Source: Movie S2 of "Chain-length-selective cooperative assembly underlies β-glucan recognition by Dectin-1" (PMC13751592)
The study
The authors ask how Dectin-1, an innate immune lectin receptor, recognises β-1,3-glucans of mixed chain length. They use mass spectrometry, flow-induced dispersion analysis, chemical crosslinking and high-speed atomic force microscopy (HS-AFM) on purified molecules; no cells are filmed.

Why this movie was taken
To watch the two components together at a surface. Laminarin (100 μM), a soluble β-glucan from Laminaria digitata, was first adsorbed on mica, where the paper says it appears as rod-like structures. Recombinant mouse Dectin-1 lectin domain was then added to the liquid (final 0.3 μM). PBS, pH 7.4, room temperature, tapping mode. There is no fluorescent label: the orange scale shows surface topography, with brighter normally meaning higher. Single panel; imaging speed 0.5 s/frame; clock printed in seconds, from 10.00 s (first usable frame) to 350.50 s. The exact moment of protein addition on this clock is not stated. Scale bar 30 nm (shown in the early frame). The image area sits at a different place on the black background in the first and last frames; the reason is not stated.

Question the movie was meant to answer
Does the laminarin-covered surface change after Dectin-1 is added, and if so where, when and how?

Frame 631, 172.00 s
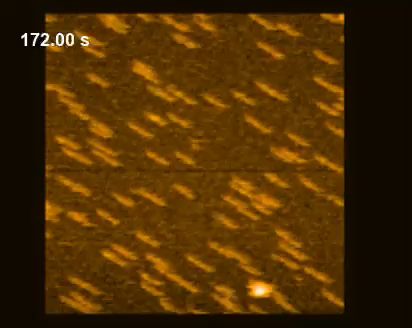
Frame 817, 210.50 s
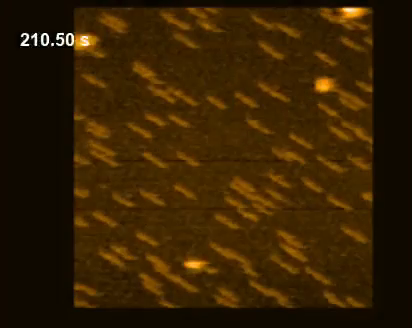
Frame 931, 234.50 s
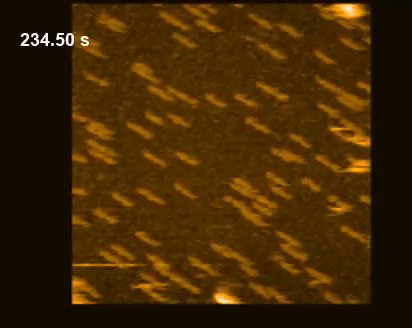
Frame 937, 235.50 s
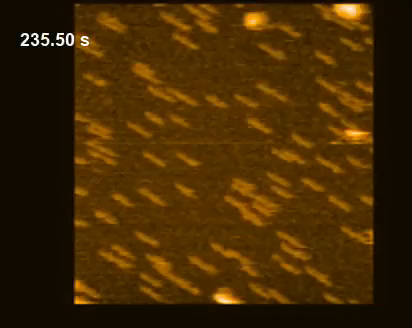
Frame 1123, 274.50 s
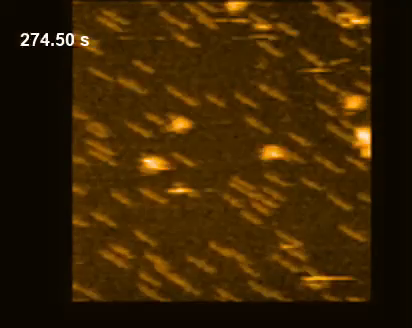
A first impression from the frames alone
The densest laminarin patch stays mostly bare while nearby sparser rods are loaded. Seen: in the sampled frames from 138 to 324 s, tall bodies sit on isolated rods, chains and marginal clusters, while the packed group almost always shows bare, separable rods (for example at 270.5, 274.5, 279.5, 289, 297.5, 306.5 and 313 s). The notes record only brief exceptions, such as 221-222 s. This group offers many neighbouring ligands, so simple multivalency or rebinding (established idea) predicts the opposite. Inference: side-by-side packing may hide the binding face, change the helix or strand state, or leave too little room for a domain between rods. The tip might also clear protein more easily from a raised patch. Chance is possible because this is one patch.

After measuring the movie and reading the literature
Crowded sugar patch is spared only temporarily
One crowded patch of sugar rods held an immune receptor less than expected for about two minutes, but it was visited normally before and after, and a second equally crowded patch was visited at the normal rate, so crowding as such does not explain it.

Not testable here: raw height data, varied tip force and further packed patches. Only two crowded patches exist in this field, so nothing below covers packed laminarin in general.

Laminarin lies on mica as parallel rods about 10 nm long; Dectin-1 shows as taller bodies that land and leave. The first reader saw one tight group that looked bare and suggested that packing hinders binding. I measured all 356 raw scans after the cut on a stabilised canvas.

Part of the observation holds. From 138 to 324.5 s the group was occupied in 45 of 299 scans and held 41 body-scans where rod length predicts 107. Two thirds of equal-sized windows are as bare, but most hold less rod; windows with comparable rod were occupied in a median 46% of scans.

The low is temporary. The group held 3 of 32 body-scans before the cut, 2.8 expected, and 6 against 5.9 at 138-172 s. It fell between 172 and 300 s, with visits 5 against 15.9 at 250-300 s. From 300 s visits were average, and after 324.5 s it was occupied in 34 of 42 scans. The stated window ends just before it fills.

Evidence against dismissing it: stays were short, 1.34 against 2.66 scans, p=0.002, and remain so without the right-hand patch (p=0.0025); visits overall were 32 against 44 (p=0.03 if independent), and brief streaks 23 against 34.5. These tests follow selection of the patch for being bare, so the p values are optimistic.

Evidence against packing as cause: a second patch with the same local rod density and cover received 39 visits, 1.11 of expectation. Its high occupancy is not decisive: it falls from 2.6 to 0.95 times expectation without its five longest stays. Outside both patches, rod density and dwell are uncorrelated over 462 visits. Bodies also sit on the centre of the group, so the site is accessible.

Best account (inference): uneven, clustered binding at low coverage, with rare long stays of the kind the paper attributes to neighbours. A rod-specific or temporary structural cause is not excluded, since the group's rods rearrange. Tip removal is known elsewhere but untested here.

No packed laminarin appears in the other four movies. The paper does not discuss packing; it only notes possible occlusion by mica, and Fig. S3 shows the group without comment. Verdict: a temporary low is seen in one patch; the packing interpretation is not supported.

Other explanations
(1) Packing hides the binding face or leaves no room: about 5%. For: visible rods lie closer than a body is wide; low occupancy and short dwell. Against: bodies sit on the group centre (frames 436, 442, 868, 871, 1036); second patch visited normally; no density-dwell correlation. Limit: n=2 crowded patches, and the second is looser in appearance (chains and doublets).
(2) Something specific to these rods (helix, branching, arrangement) speeds release: about 12%. For: dwell deficit persists for lone arrivals (1.23, n=26, p=0.0016). In S3 one of four rods is covered in 0.50 of scans, others 0.92-1.00, so rods may differ. Against: deficit gone late; rods of the group rearrange, although that could also be why the deficit was temporary. Untested.
(3) Tip clears protein there: about 5%. Documented in other systems. Against: not low early or late. Needs varied scan force or speed; cannot be run.
(4) Footprint exclusion: about 3% as sole cause; too little coverage at 172-300 s (inference, not simulated).
(5) Missed detection: unlikely; the same detector finds bodies in the group early, at 209-222 s and late.

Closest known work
PMC13751592 (opened, source): nearest; same movie, neighbour-stabilised dwell on one chain, mica occlusion raised; no packing analysis. What is left: a temporary low on one laminarin group, cause unknown. PMC7496922 (opened): the HS-AFM tip disrupts monodentate, less so bidentate, streptavidin-biotin; different system, no packing. PMC7915573 (opened): review; Dectin-1 recognises the middle of chains, length-dependent; no surface packing. PMC6678557 (abstract only): insect glucan-binding proteins distinguish ultrastructures by ELISA. PMC13693245 (abstract only): IgG on flat surfaces reported best at 10-16 nm antigen spacing.

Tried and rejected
Withdrawn from my first version: 'denser rods elsewhere have longer dwell' (came from the right-hand patch alone; correlation nil without it), and use of the right patch's long dwell as decisive (a few stays, the longest 55 and 37 scans near x=361, y=138). Looser thresholds counted rod brightening, so dropped. Wider tracking (16 px) kept the group's dwell low (1.50). Bare-scan figures in a check are invalid for partly visible windows; a check replaces them. Skeleton length may underestimate merged rods; area normalisation gives 0.64 for visits. Not runnable: other packed patches in raw data, varied tip force, denatured glucan.

